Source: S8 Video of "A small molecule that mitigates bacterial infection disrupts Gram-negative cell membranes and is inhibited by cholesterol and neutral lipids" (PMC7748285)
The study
The authors study JD1, a small lipophilic molecule found in a screen for compounds that lower the load of Salmonella Typhimurium inside macrophages. They ask how it acts on bacteria and whether it affects host cells.

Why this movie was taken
It is one of a dose series (0.25 to 64 µM) testing JD1 on host cells. RAW 264.7 mouse macrophage-like cells, with no infection step described, were stained with Nile red (red), a lipophilic dye that fluoresces when it integrates into membranes. They were then kept in low-dose Nile red and given 0.5 µM JD1 (0.32% DMSO). The label reads "D13 0.5 uM"; D13 is not explained in the paper, presumably a code for the compound or the well. Single panel; the grey background looks like transmitted light, which the methods do not mention. Fluorescence is described as a maximum projection of five images over 15 µm depth, 40x confocal. One frame per hour, 0 to 16 h by the printed clock. Scale bar 20 µm.

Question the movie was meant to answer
What happens to the cells, and to their Nile red staining, over 16 hours at this dose?

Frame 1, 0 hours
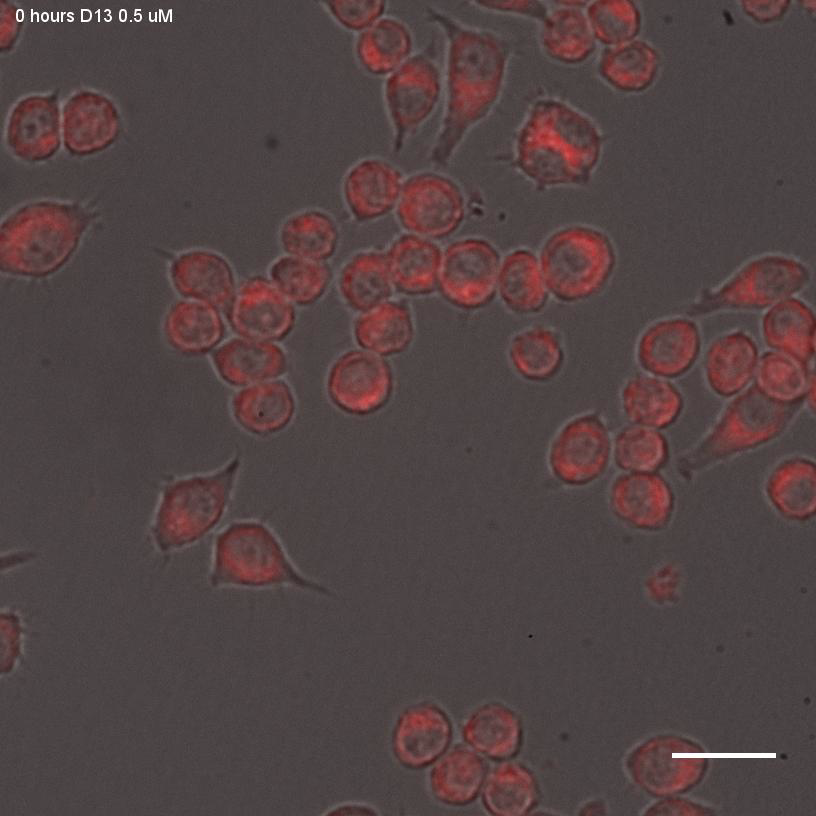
RAW 264.7 cells are macrophage-like: they adhere, crawl, engulf particles and keep dividing, and all of this depends on intact, constantly recycled membranes. Nile red partitions into those lipids, so it reports plasma membrane, ER, endosomal membranes and any lipid droplets together; it does not by itself report viability. JD1 is lipophilic too, so the test is whether a dose at the low end of the series disturbs host membranes, or whether the cells keep their shape, move and multiply.

At the start the population looks healthy. Most cells are rounded and sit in small clusters, as this line often grows, while several are spread or spindle-shaped with tapering processes, so they are attached and probably migrating. Nile red fills the cytoplasm and leaves the nuclei dimmer, as expected for a membrane-rich cytoplasm around a nucleus with little lipid. Cell outlines are smooth and unbroken, without obvious blebs or swelling. One large cell holds two dim nuclei with strongly stained cytoplasm between them; it is either binucleate or late in division, and later frames may decide. A small ragged stained body lying apart is probably a cell fragment, present too early to blame on JD1.

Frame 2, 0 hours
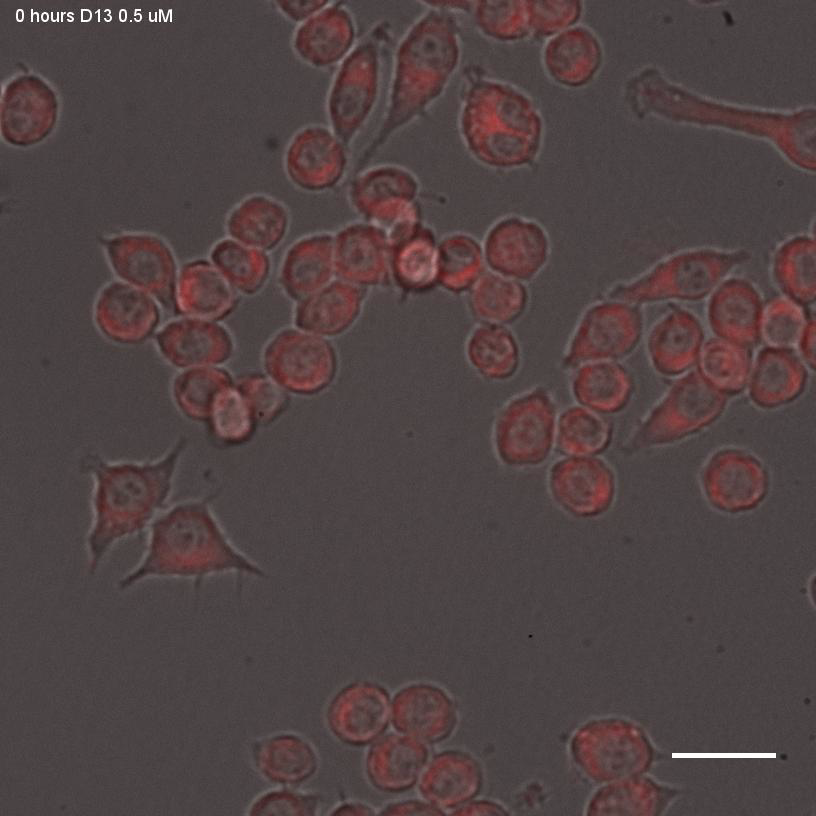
The cells stay motile and well attached, and none shows the swelling or blebbing expected of membrane injury. The clock still reads 0 hours, but real time has clearly passed. Allowing for a shift of the whole field, the spread pair has reshaped, putting out sharper corners and fine retraction fibres, while a long cell at the edge has pushed a broad-ended process at least 25 µm into open space. This needs working actin, adhesion and membrane supply.

The clusters rearrange too. A few small, bright-rimmed cells now sit raised over their neighbours, probably climbing or loosely attached, though rounding for division is possible. Where one large round cell stood at the end of the central chain, two smaller cells now touch, which suggests division, but a neighbour may have moved in.

The two-nucleus cell has no furrow and its nuclei remain in shared cytoplasm, so binucleate is now more likely. Nile red still fills the cytoplasm but has dimmed by about a fifth. Cells in the 0.25, 2, 8 and 64 µM movies lose a similar share at this step, so it does not report the dose; dye probably leaks back out into the weaker staining medium, with bleaching or focus as alternatives.

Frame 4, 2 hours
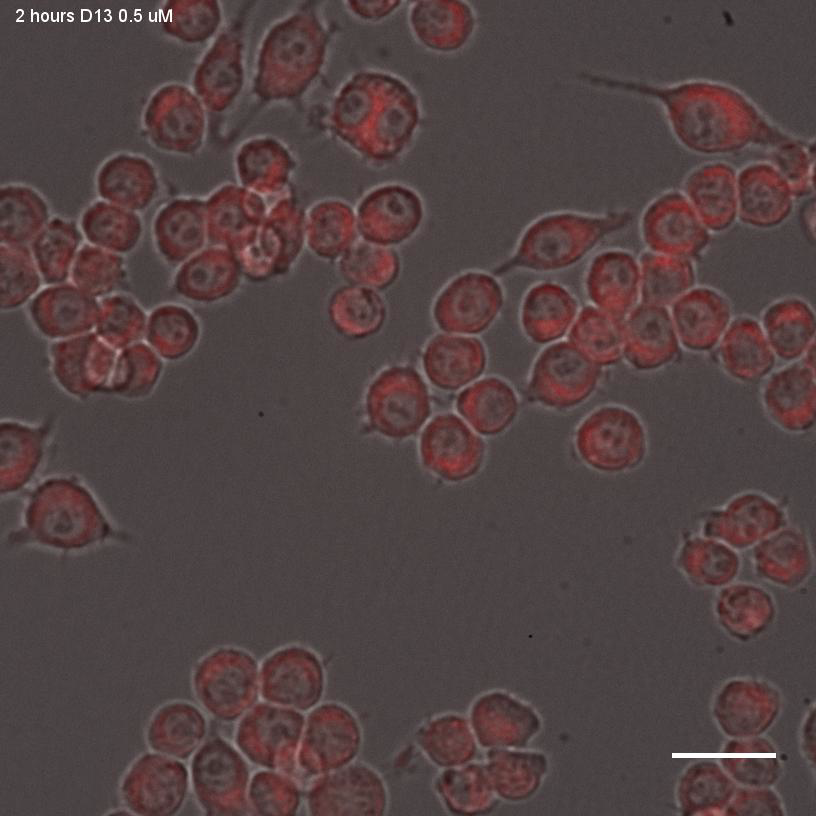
Several stretched cells are drawing in their processes, while others have probably divided. After allowing for the shift of the whole field, the long cell's broad-ended process has thinned to a fine tail and its tip has pulled back roughly 12 µm, and the visible triangular cell of the spread pair has rounded, with shorter corners. This fits loss of front adhesion and actomyosin contraction, as happens when macrophages pause or turn; a mild early effect of JD1 or of handling cannot be excluded without a control.

Two large touching cells near the bottom have been replaced by four smaller ones, which makes two divisions likely, although no furrow was caught. The two-nucleus cell still shows two separate nuclei in one cytoplasm, so it is almost certainly binucleate.

Neighbours press together along flattened contacts without swelling or blebbing. Nile red stays at its reduced level, neither falling further nor recovering. A single step that holds argues against continuing bleaching or a passing loss of focus; the dye has probably settled to a new balance with the weaker staining medium.

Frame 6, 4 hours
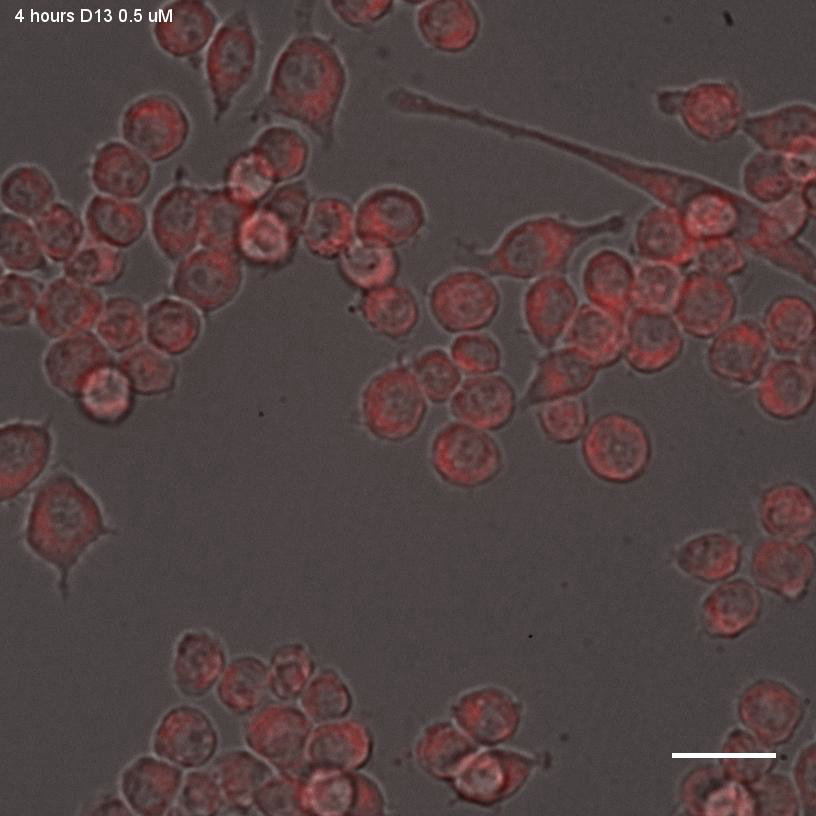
The binucleate cell has left its place, crossed open ground and reached the neighbouring chain, showing that its motility machinery works well. It stretched with its two nuclei in tandem, which settles that it never split, and its body moved roughly 60 µm to overlap the chain of cells. Its tail tip stays near its former site, so the cell now spans at least 80 µm. Probably the front pulls by actin-driven protrusion and myosin contraction while rear adhesions are slow to let go. Such stretching makes a general loss of motility or membrane integrity unlikely at this dose.

Division probably continues: two large cells atop the lower cluster have given way, one after the other, to four small ones, and one cell of the central group to two. More bright-rimmed round cells are perched on neighbours; mitotic rounding, climbing or early detachment could each explain them. Nile red still fills the cytoplasm without a clear population-wide change.

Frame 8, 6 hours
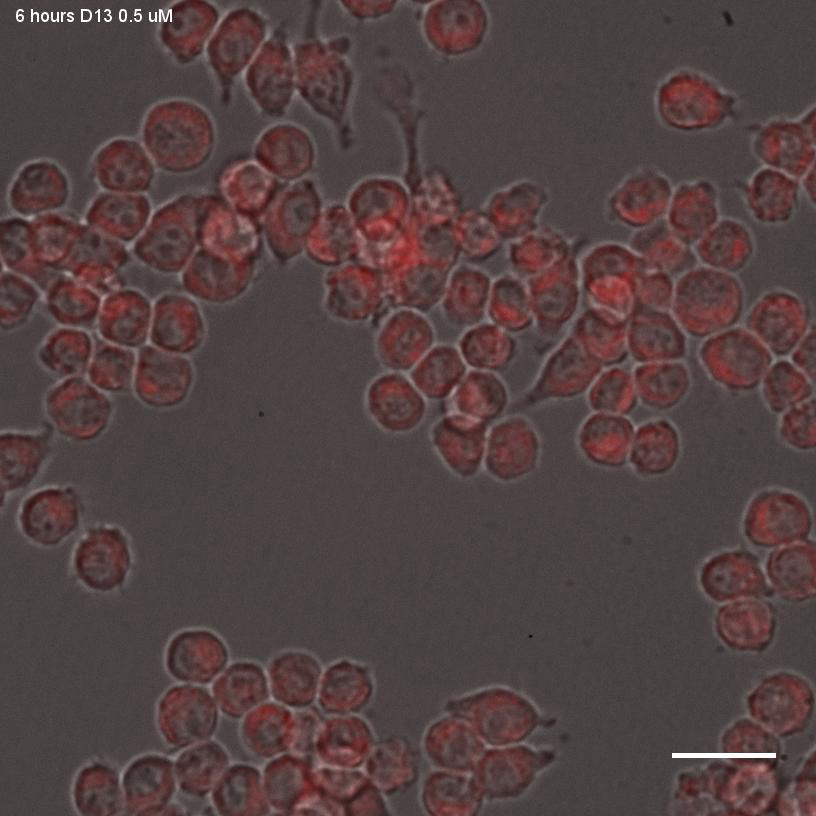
The binucleate cell has reversed: its body swung back roughly 50 µm within about an hour, its two nuclei again in tandem below the old tail tip. The tail probably stayed anchored, so that contraction could draw the body back once the front let go; a fresh protrusion from the tail end would look similar at this frame rate, and no adhesion or force reporter is present to decide. By the end a thin process, probably its own, still reaches that site from the crowded cluster, where the body is hard to separate from its neighbours.

Division is now better supported. The isolated triangular cell became two touching cells, which then moved apart, and a large round cell below the main cluster likewise gave a pair; isolation makes arrivals unlikely. Several other large cells have probably divided too, so the cell cycle continues at 0.5 µM.

Nile red looks patchier in some cells, and strongest where the central cells pile up; overlap or focus may explain this. A few ragged, granular cells there could be ruffling or starting to bleb, but there is no widespread swelling or loss of staining.

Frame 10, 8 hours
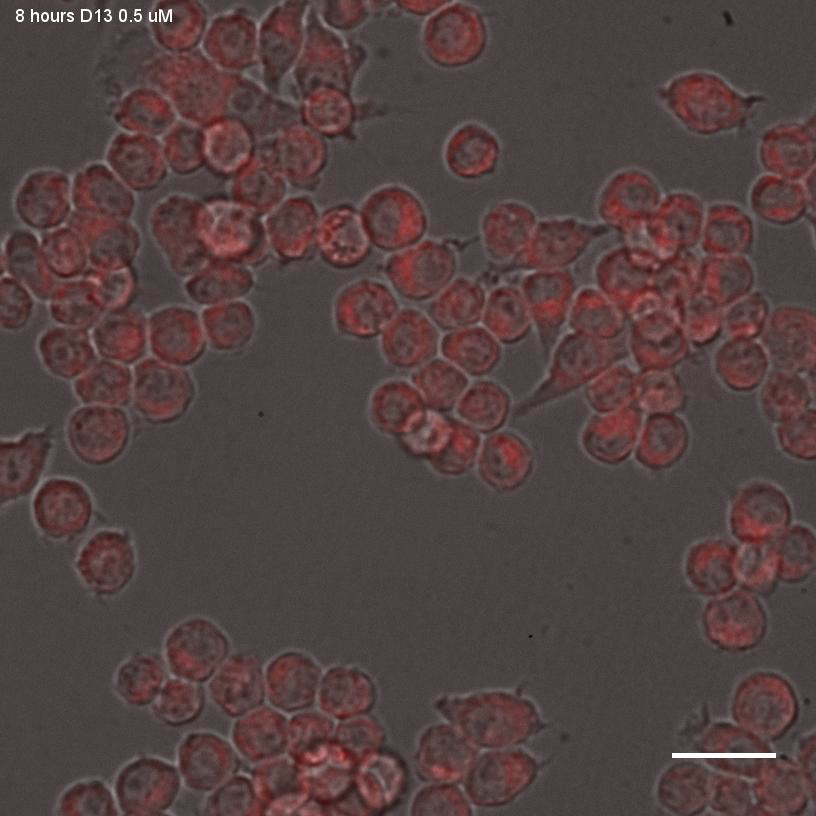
The binucleate cell has hauled itself out of the central crowd and is now migrating the other way, which fits an intact cycle of adhesion, contraction and protrusion. It first reappeared fully spread near its old anchor, both nuclei visible, then crossed about 35 µm into the upper-left cluster, apparently spreading a thin, fan-shaped lamella ahead and leaving fine fibres behind. The strong Nile red in the central pile vanished as it left, so that brightness was mainly overlap, and the raggedness there was not spreading blebbing.

Division continues. A large cell below the upper-left cluster rounded up, its stain even and without a clear dim nucleus, as expected in mitosis, then gave way to two smaller touching cells. A large cell at the edge of the lower cluster was likewise replaced by a pair.

One round cell in the central chain now looks speckled with small dark inclusions, possibly vacuoles or early injury. It is an exception: Nile red is otherwise broadly unchanged.

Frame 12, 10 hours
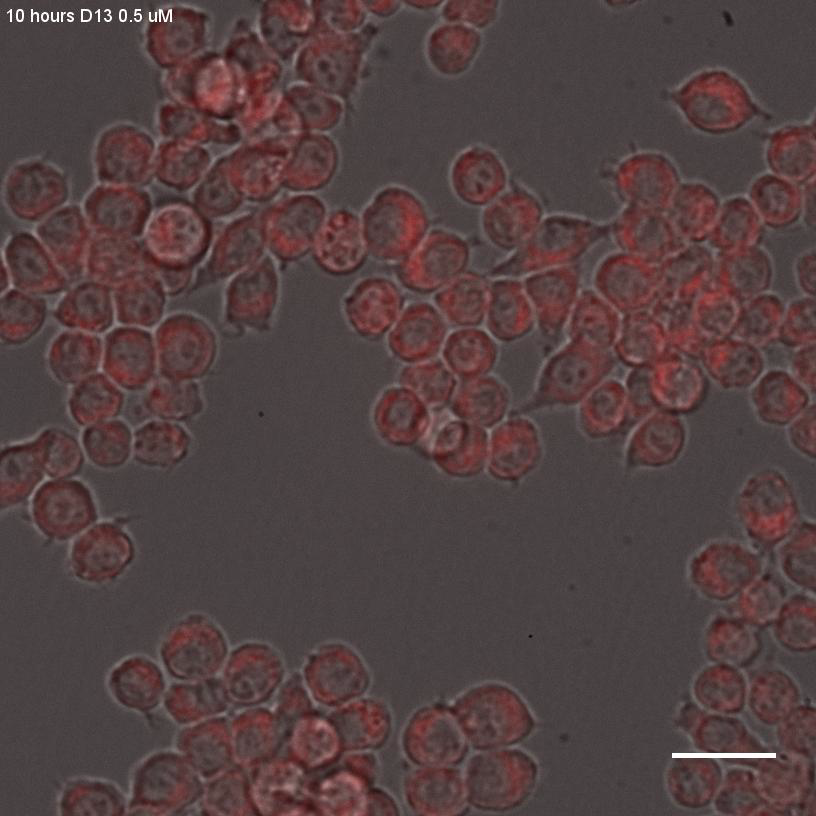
Cell division is the main event, so the cell cycle is still running ten hours into 0.5 µM JD1. A large round cell at the edge of the lower-right group became two smaller touching cells that persist. Below the upper-left cluster, two large cells probably gave four; one had first become evenly stained without a clear nucleus, as in mitosis.

The speckled cell of the central chain now holds several distinct round inclusions, and a few other cells look similarly granular. The inclusions are dark in transmitted light, whereas Nile red neither drops out nor brightens clearly over them. Watery vacuoles such as macropinosomes or swollen endolysosomes, and dense or lipid-rich granules, therefore both remain possible. The cell stays round and stained without blebbing, which weakens rapid injury as the explanation, though slow stress or a JD1 effect remains possible; a cell with similar dark inclusions is present from the first frame at 0.25 µM, so they need not be caused by the drug.

The binucleate cell's fan-shaped lamella has disappeared and its body is lost in the crowded upper cluster, where overlapping cells stain strongly. The long process trailing from that cluster has also withdrawn, consistent with rear release and contraction. Nile red shows no population-wide loss.

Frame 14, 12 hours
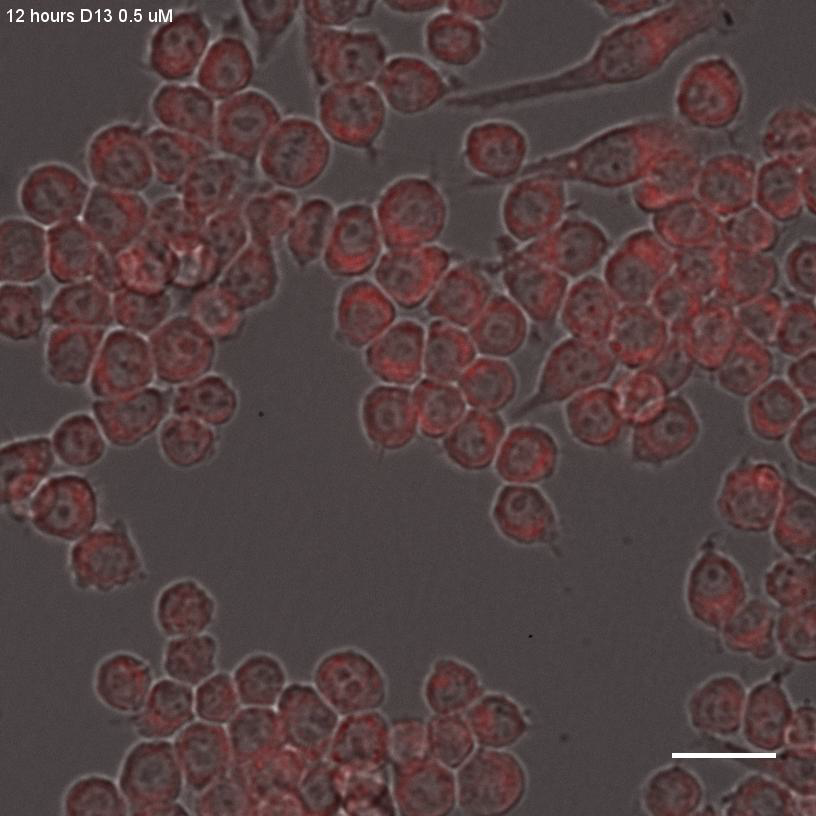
Macrophage motility and division both continue after twelve hours at 0.5 µM. A broad, thin lamella emerged from the upper cluster, then was gone. A stretched cell now joins the right-hand group roughly 45 µm away, its long tail pointing back toward the cluster. This is probably one migrating cell, protruding at the front while its rear adhesions release slowly. Whether it is the binucleate cell is unclear, because only one nucleus can be made out. A second cell nearby is stretched over at least 50 µm, whereas the isolated two-tailed cell drew in its processes and rounded.

A large cell at the right edge of the lower cluster was replaced by two smaller touching cells that persist, so it probably divided. Several raised, bright-rimmed cells are gone from their perches without leaving visible debris, suggesting settling or movement more than death.

The cell now at the speckled cell's position has no obvious inclusions. If it is the same cell, they were reversible, which weakens progressive injury. Nile red still labels cytoplasm throughout; its average has slipped by under a tenth, too little and too even to suggest membrane loss.

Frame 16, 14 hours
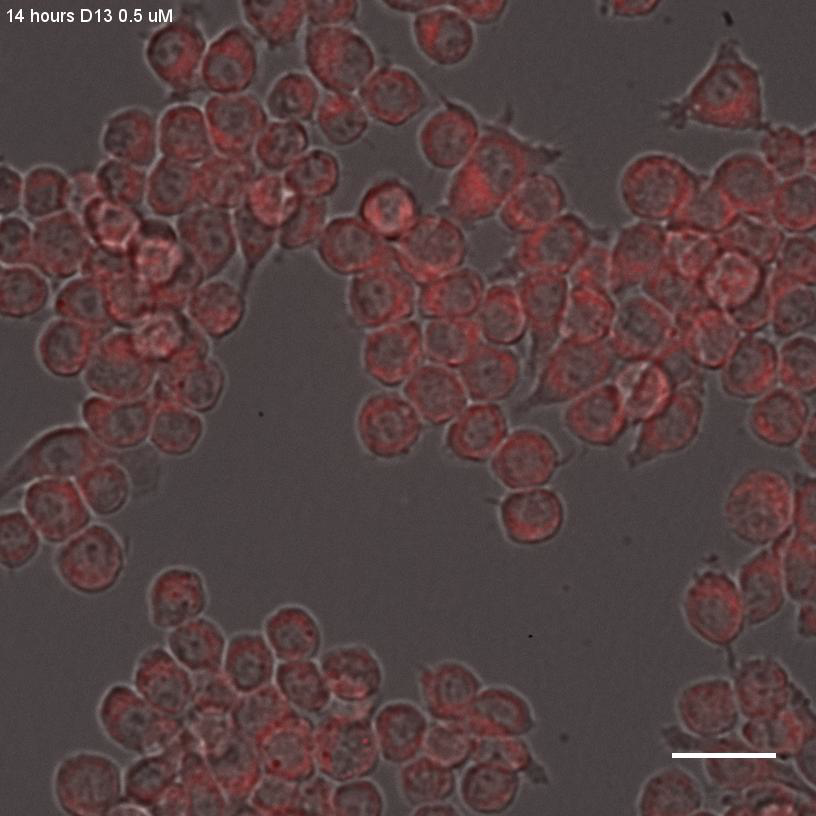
The macrophages are still remodelling their adhesions quickly: both stretched cells beside the right-hand group have given up their long tails. The upper one shortened, with its body drawn up against a round neighbour. Then one cell of that pair disappeared from the spot while a broad, angular cell appeared at the near end of the central chain, probably the same cell after crawling 35 to 40 µm. The cell left behind flattened into a triangle with spiky corners, so spreading and contraction are both working.

Division also continues: a large cell at the edge of the lower cluster gave way to two smaller touching cells. More bright-rimmed cells are now perched on the upper-left cluster, perhaps because space is filling, although mitotic rounding or weakening attachment would look similar.

A few lower-cluster cells hold small dots. Most are granules dark in transmitted light, with Nile red only modestly stronger than around them, so lipid droplets are possible but not shown. They stay few, unlike the numerous bright Nile red spots that cells at 8 µM carry by this time. Cytoplasmic staining persists and I see no widespread swelling or blebbing.

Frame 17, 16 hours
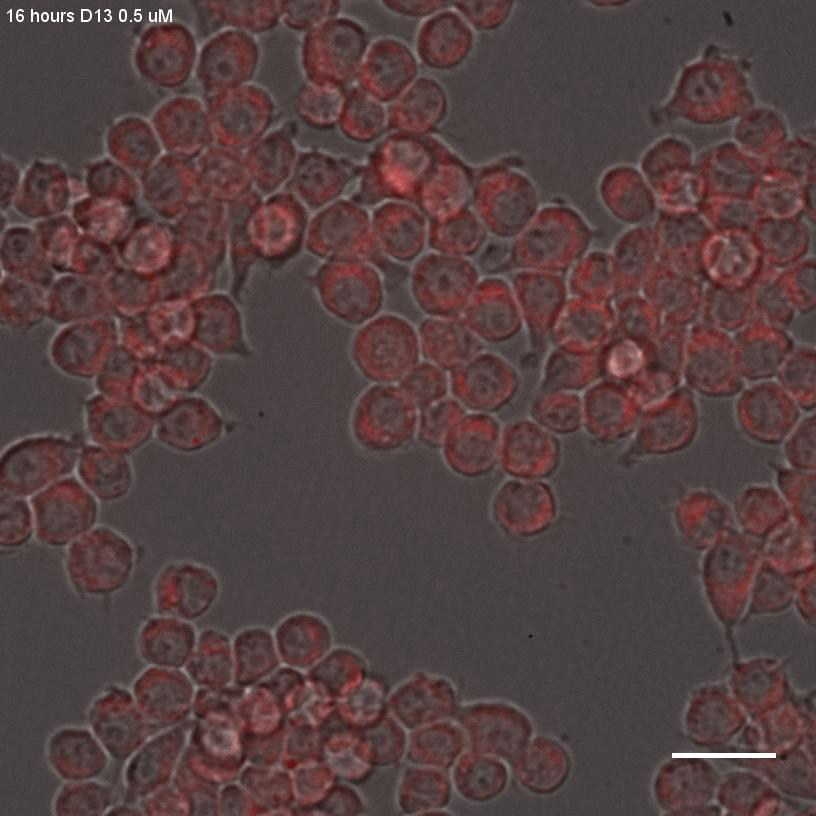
The macrophages end the series still dividing, moving and retaining Nile red in their membranes. Two large round cells at the edges of the right-hand groups, one evenly stained without a clear nucleus, have each given way to two smaller cells, probably by division. In the central chain, another large, evenly stained cell may be entering mitosis.

Adhesion also keeps turning over: the triangular cell has partly drawn in its corners, while a cell farther down has stretched and kept a long tail attached to the group below. More bright-rimmed cells sit on neighbours, especially in the lower cluster, as expected when growing clusters run out of attachment space.

One perched cell is now small, compact and strongly refractile, while its Nile red is within the range of its neighbours. It may be condensing in death, but a small, loosely attached daughter cell or one out of focus would look similar. Small dots persist in a few cells without multiplying, so lipid droplet build-up is not supported. At 0.5 µM I see no population-wide membrane injury over 16 hours; without a control, slower growth or subtle stress cannot be excluded.

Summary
RAW 264.7 macrophages live by remodelling membrane and cytoskeleton: actin pushes the front out, adhesions hold, myosin pulls the rear in, and division adds cells. Movement and division, the visible outcomes, continued at 0.5 µM JD1. At 0 h, mostly round cells sat in small clusters with a few spread ones among them. By 2 h, after the field had shifted, some had shortened their processes. From about 4 to 8 h, a binucleate cell crawled out, swung back toward its old site and moved off again. Other cells stretched beyond 50 µm by 12 h and had largely retracted by 16 h.

Large round cells repeatedly gave way to smaller pairs, most convincingly the isolated cell that was two by 8 h. From 2 to 16 h, cell number rose from roughly 80 to 145, probably mainly by division, though cells could also enter at the edges. Clusters merged into crowded sheets, with more bright-rimmed cells perched on top. Nile red dropped by about a fifth in the first step, then stayed within about a tenth of that level, mainly cytoplasmic with dimmer nuclei.

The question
The cells stay attached, move and multiply for 16 hours, and after the early step Nile red shows no population-wide loss or redistribution. A similar early drop (11 to 21%) occurs at 0.25, 2, 8 and 64 µM, so it probably reflects dye settling to the weaker staining medium rather than JD1. Compare 2, 8, 12 and 16 h: outlines remain smooth, without widespread swelling or blebbing, while clusters grow. One compact, refractile perched cell at 16 h may be dying.

The higher doses show what was absent here. At 64 µM many cells have huge thin blebs by the second frame, and the cell-covered area never grows; at 8 µM bright Nile red spots, probably lipid droplets, accumulate over hours, over a hundred in the field against about nine here at 16 h. Covered area grew about 1.6-fold from 2 to 16 h, as at 0.25 µM.

The movie answers the question partly. It is clear for gross injury, but no untreated or DMSO control stained with Nile red is available, so a mild effect shared with 0.25 µM could be missed. Stable staining is also weak evidence for membrane integrity: the injured cells at 64 µM keep their Nile red too.

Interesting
1. The binucleate cell (0 and 2 h) kept two nuclei and shuttled tens of micrometres, returning toward a tail that may have served as an anchor. It may come from failed cytokinesis or from fusion. I am confident it is binucleate, but not of its origin, its later identity or the anchor. Track nuclear and membrane reporters from before treatment, and image paxillin at the tail.

2. One central-chain cell held dark round inclusions at 8 to 10 h, and the cell in its place lacked them at 12 h. They show in transmitted light but not clearly in Nile red, so they may be macropinosomes, swollen endolysosomes or dense granules. A cell at 0.25 µM has similar ones from the first frame, so they may not be due to JD1. Confidence is low, because the cell's identity is uncertain. Image fluid-phase dextran, LAMP1 and a lipid droplet dye every few minutes, with and without JD1.

3. Bright-rimmed cells perched on neighbours became commoner by 16 h. Crowding, mitotic rounding or weakened adhesion could explain them; they also pile up at 0.25 µM. I am fairly sure of the increase, not of its cause. Vary seeding density, and combine a DNA dye with phospho-histone H3 and annexin V staining, against a DMSO control.

